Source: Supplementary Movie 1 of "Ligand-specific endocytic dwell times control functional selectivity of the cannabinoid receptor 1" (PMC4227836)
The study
The authors use live-cell TIRF microscopy, which images fluorescence at and close to the cell surface touching the glass, together with biochemistry, to study endocytosis and signalling of the cannabinoid receptor 1 (CB1R) after different agonists.

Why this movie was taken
It is a control for where the imaged receptor clusters are located. A HEK cell co-expresses SEP-CB1R (CB1R with the pH-sensitive fluorophore super-ecliptic phluorin on its extracellular end; presumably the green channel) and RFP-β-arrestin-2 (presumably the red channel). Cells were given 5 μM WIN 55,212-2, a CB1R agonist, to induce receptor clustering and endocytosis; MES at pH 5.5 is then perfused. Single panel with both channels overlaid, acquired simultaneously. The caption gives 10 Hz; the file has 33 frames, but there is no printed clock, and whether every acquired frame was kept is not stated. The frame of perfusion is not marked. No scale bar is given.

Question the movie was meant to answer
Does the fluorescence in either channel change when acidic medium is perfused, and if so where in the cell and how quickly?

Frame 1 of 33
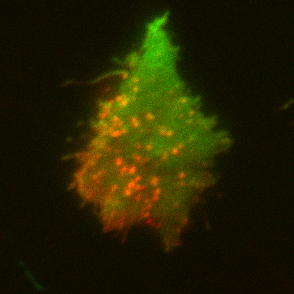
CB1R is a G-protein-coupled receptor in the plasma membrane of this HEK cell. When WIN 55,212-2 activates it, receptor kinases are known to phosphorylate its cytoplasmic tail; β-arrestin-2 is then recruited from the cytosol and can help gather receptors into clathrin-coated pits for endocytosis. The SEP tag sits on the receptor's extracellular end, so it is bright while facing neutral medium and should go dark within moments of meeting pH 5.5. Receptor in a sealed, near-neutral vesicle would be shielded, whereas an already acidified endosome would be dim from the start. RFP-β-arrestin-2 is cytosolic, so it should report where arrestin sits with little direct response to outside acid.

The cell looks agonist-activated and not yet acid-quenched: SEP-CB1R fills the adherent membrane, strongest in the tapered end, and extends along thin processes at the margin. β-arrestin-2 is concentrated in scattered puncta, many also carrying SEP signal, consistent with arrestin bound at receptor clusters. Arrestin signal is relatively stronger toward the broad end, perhaps from uneven adhesion or illumination. This frame alone cannot tell whether the clusters are open to the medium or sealed just beneath the membrane; the acid will test that.

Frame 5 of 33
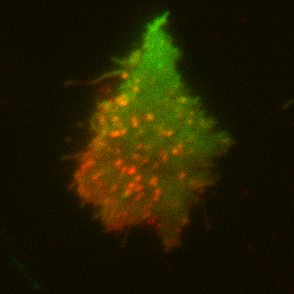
The cell still holds most of its receptor at near-neutral pH, but SEP-CB1R is already fading unevenly: the broad end loses about a fifth of its signal while the tapered end loses only a few per cent. Bleaching would be expected to dim both ends in step, and RFP-β-arrestin-2 is steady after a small early dip. The pattern therefore leans toward medium near the broad end turning acidic first, although a local change in contact with the glass could contribute.

Most β-arrestin-2 clusters stay in place, as expected if they sit in pits anchored to the membrane and cortex, although docked vesicles could look the same. A few remodel: one central punctum gains arrestin, while a short string near the broad end fades, probably as arrestin exchanges or structures leave the evanescent field. Beside a central arrestin group, a small SEP spot brightens over the last two frames without a matching gain in arrestin. It may be receptor newly delivered to the surface or drifting into view, but two frames cannot decide.

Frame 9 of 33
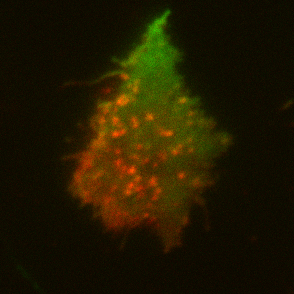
The cell keeps losing SEP-CB1R, and the fade now reaches the tapered end, which barely changed before but drops by about a fifth in these four frames. A delayed start followed by faster loss is not how bleaching behaves. In this study's companion recording of the same constructs without acid, SEP also falls only about 3% over a similar number of frames, so gradual mixing of acid at the cell surface is the more likely cause, unless illumination was much stronger here. Clusters dim along with the membrane, so their receptor probably meets the same medium.

β-arrestin-2 stays at most of the same sites, so the loss of SEP in clusters need not mean that they are disassembling. An elongated central cluster gains arrestin, probably by recruitment or movement closer to the glass. The small SEP spot noted earlier is gone. SEP alone flares at two new sites, for one frame on the broad flank and for about two in the tapered end. Such brief bursts without arrestin fit vesicles fusing and delivering receptor to the surface, a guess the frames cannot prove.

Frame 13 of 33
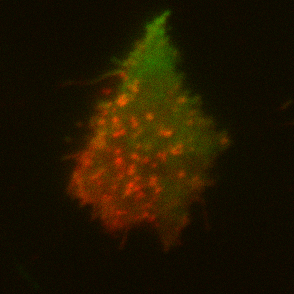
The cell keeps losing SEP-CB1R signal in small steps and now retains only about half of what it started with. The delayed tapered end has caught up with the rest of the cell, and the marginal processes fade with it. RFP-β-arrestin-2 hardly declines, so general lifting from the glass or defocus does not explain the loss. Progressive acid mixing fits best; SEP's pKa is known to lie near 7, so halving it needs only mildly acidic medium, and most exposed receptor has probably not yet met pH 5.5. Bleaching may add a little.

β-arrestin-2 holds at most of its sites, including the large cluster beside the tapered end and the elongated central one, so arrestin scaffolds outlast the SEP dimming. Arrestin shifts locally: one punctum in the middle of the cell brightens while its neighbour toward the broad end weakens, and the cluster at the tip of a lateral protrusion becomes more arrestin-rich. Such opposite changes in nearby puncta argue for local exchange or movement in depth rather than a cell-wide response to acid.

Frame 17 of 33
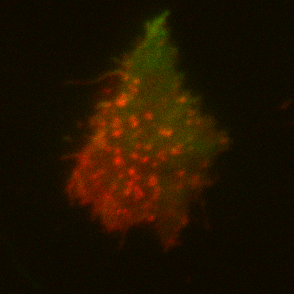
The cell keeps losing SEP-CB1R across its surface, down to about 40% of the start, but one burst interrupts the decline. At frame 14 a patch at the base of the tapered tip suddenly brightens by about 60% in SEP with no gain in arrestin, and has faded by about the next two frames. A sudden, SEP-only flare with a broad halo fits a vesicle fusing and spilling receptor into the membrane, as SEP-tagged receptors do in other cells (PMC4217495); a ruffle touching the glass should have raised arrestin signal too. If it was a fusion, the medium there was not yet acidic enough to silence SEP.

Clusters lose SEP with the membrane around them, including the central punctum and the large one beside the tapered end, so their receptor probably faces the same acidifying medium. Persistent arrestin argues against the cell lifting from the glass. Local rearrangement continues: one cluster near the neck of the tapered end resolves into separate puncta, and an elongated one becomes more compact, probably through small lateral movements or arrestin exchange.

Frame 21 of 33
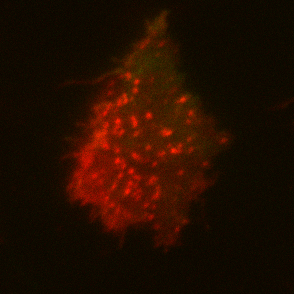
The cell now loses SEP-CB1R abruptly, as expected if medium close to pH 5.5 has reached the receptor's extracellular tag. The gradual decline had already removed about two-thirds of the starting signal; between frames 19 and 20 the remainder falls by about 40% in a single frame, similarly in the tapered end, centre and broad end, leaving roughly a fifth of the start. Arrestin's level and pattern hardly change across that step, so neither defocus nor a gap in the recording readily explains it, though a lasting fall in SEP excitation would look alike.

The clusters darken in step with the membrane around them and keep β-arrestin-2, so most of their receptor was probably open to the medium, in surface clusters or unsealed pits rather than closed neutral vesicles. One small SEP spot in the neck of the tapered end appears as the rest darkens; it could be a near-neutral vesicle or receptor just delivered. One frame after the drop, arrestin puncta become about a fifth brighter and sharper across the cell, more likely by refocusing or closer contact with the glass than by sudden recruitment.

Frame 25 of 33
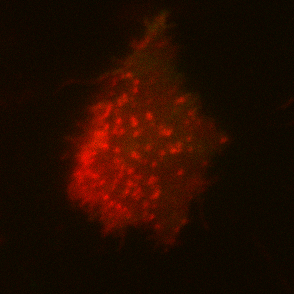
The cell stays in its acid-quenched state: SEP-CB1R does not recover, and its residue sinks by about a quarter overall, but by about two-fifths in the tapered end. The surface there is probably finishing its acidification. The slower loss beneath the middle of the cell could include an internal near-neutral pool; in neurons, receptor in the ER stays bright through an outside acid pulse and then dims slowly as the cytosol acidifies (PMC2794868). The small SEP spot in the neck of the tapered end also fades out, and no arrestin cluster stands out as still SEP-bright, which supports most clustered receptor being open to the medium.

β-arrestin-2 stays at most of its sites, including the elongated central cluster, so these scaffolds outlast the quench. Its distribution shifts modestly: several puncta toward the broad end fade or blur, while diffuse arrestin strengthens along one flank and a row of spots near that margin becomes clearer. Closer contact with the glass there, with slight lifting or defocus elsewhere, probably explains this; partial arrestin release into the cytosol is possible but unproven. A long marginal process also bends, so the membrane is still moving.

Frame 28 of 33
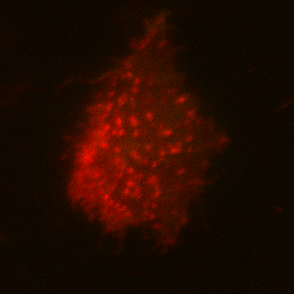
The cell remains acid-quenched: SEP-CB1R shows no recovery, and its faint residue, now about a tenth of the starting signal, is lost faster at the edges than in the centre. The extreme tip, once the brightest place, loses nearly half of what it had left, while the middle of the cell loses about a quarter and becomes the strongest remaining area as a diffuse haze. That reversal fits surface receptor finishing its acidification while a deeper, partly shielded pool dims more slowly, although incomplete quenching would look similar. Receptor internalised now would probably carry acidic medium with it and stay dark, so continued darkness does not show whether endocytosis has stopped.

β-arrestin-2 still marks most of the same clusters several frames after the quench, so low outside pH has not visibly dispersed them. The diffuse arrestin along the bright flank eases a little and the punctum at the lateral protrusion's tip weakens, while one near the opposite margin strengthens. Such mixed, modest changes fit small shifts in membrane contact or local arrestin exchange, and the flank's easing gives no support to a growing cytosolic release of arrestin.

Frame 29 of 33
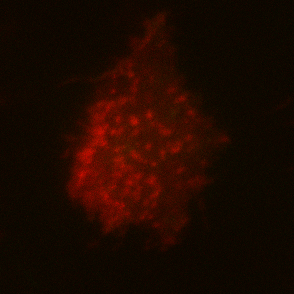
The β-arrestin-2 signal now falls by nearly a quarter across the whole cell within a single frame. Puncta, the diffuse arrestin along the bright flank and the marginal process all dim, and many puncta blur. If arrestin were leaving clusters for the cytosol, the diffuse pool should hold or rise as the puncta fade, yet both fall together. The faint SEP residue drops by about a third in the same frame, and the cell's image shifts very slightly, so a focus jolt or lifting from the glass explains the change better than any arrestin biology. A fall in excitation would dim both signals but not blur the puncta. Slow cytosolic acidification would not act in one frame.

Most clusters are still recognisable in place, so the scaffolds persist. Losses are uneven, however: one central punctum stays prominent while its neighbour fades strongly, and a spot among the group toward the broad end nearly disappears. Tilt or a depth change could do this, as could a longer gap before this frame.

SEP-CB1R stays quenched; the tapered tip is now nearly dark, and what remains is mainly a blurred central haze.

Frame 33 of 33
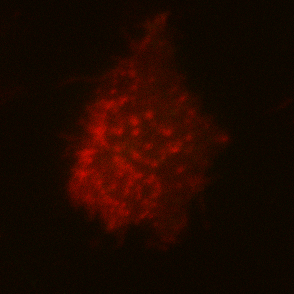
The cell ends the movie still acid-quenched, with SEP-CB1R at about 6% of its starting level. What remains is a blurred haze under the central region, plus one small SEP spot with no matching arrestin punctum toward the opposite margin. The spot is clear for about four frames and is fading by the last. Receptor in a near-neutral vesicle or other shielded compartment would produce this, so a small internal pool probably exists, though incomplete quenching could account for the haze. No arrestin cluster regains SEP.

Arrestin signal stays near its reduced level instead of rebounding, so sustained lifting or defocus fits better than a brief excitation drop. Within that level, clusters still remodel, and somewhat over half of the sites seen just after the quench are still occupied. A central punctum strengthens beside its stable neighbour, while a spot next to the elongated cluster fades and two puncta along the opposite margin weaken. Toward the broad end, separate puncta blend into bands and a ring-like outline, through lateral movement, arrestin exchange or blur.

Overall, acid darkens clustered and surface SEP together but spares many arrestin clusters, so most visible clustered receptor was probably at the surface.

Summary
CB1R activated by WIN 55,212-2 recruits cytosolic β-arrestin-2, which is known to help gather receptor for endocytosis. The SEP tag tests where that receptor sits, because it goes dark only where acid reaches it. At frame 1 (0 s), SEP-CB1R fills the adherent membrane, and many arrestin puncta also carry SEP. From the first frames SEP fades, first at the broad end and a few frames later in the tapered end, and by frame 19 about two-thirds is gone while arrestin loses only about a seventh. Between frames 19 and 20 the remainder falls by about 40% in one frame, across membrane and clusters alike, and it sinks slowly to about 6% of the start by frame 33 without recovering. Arrestin puncta remain and briefly sharpen at frame 21, probably through refocusing or closer contact with the glass. At frame 29 both signals dim together, most likely through lifting or defocus. At 10 Hz the movie would last 3.2 s, but arrestin remodels between frames about as much as it does in 3 s in the companion recording, so the real interval is probably seconds.

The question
SEP-CB1R darkens across the tapered end, central membrane, marginal processes and clusters, while the arrestin signal does not collapse. Clusters lose SEP in proportion to the membrane around them, so most clustered receptor was probably open to the medium, in surface clusters or unsealed pits. The loss has a gradual phase, a one-frame step and a slow tail. Bleaching is a poor explanation for most of the gradual phase: it starts at different times in different regions, and SEP falls only about 3% over a similar number of frames in the companion recording without acid, although illumination may have differed. Progressive medium exchange fits better; in neurons under acid perfusion, surface pHluorin quenches as fast as the bath is replaced (PMC2794868). How quickly in seconds stays open, because perfusion onset is unmarked and frame timing uncertain. Without a return to neutral pH, reversible quenching is not separated from permanent loss. A small shielded pool is likely, and already acidified receptor would be missed.

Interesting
Brief SEP-only bursts punctuate the decline, on the broad flank at frame 6 and, most strongly, at the base of the tapered tip at frame 14. They could be vesicles fusing and delivering receptor during agonist exposure, vesicles passing through the evanescent field, or local ruffles. That they occur is clear; that they are fusions is only moderately likely. Faster imaging with brief acid pulses and a vesicle-fusion blocker would test it.

Arrestin clusters outlast the quench, but only in part: somewhat over half of the sites seen just after it are still occupied at the end, and sites were also turning over before it. This suggests that scaffolds tolerate brief outside acid, with exchange maintaining some of them, though focus loss may lower the count. FRAP of arrestin, with a clathrin marker and neutral-buffer controls, would test it.

The last SEP residue is a blurred central haze, with one small SEP spot that has no arrestin punctum. An ER or other near-neutral internal pool would explain both; incomplete surface quenching could explain the haze. Confidence is low at this signal level. Ammonium chloride to unmask acidic stores, and an ER marker, could distinguish them.

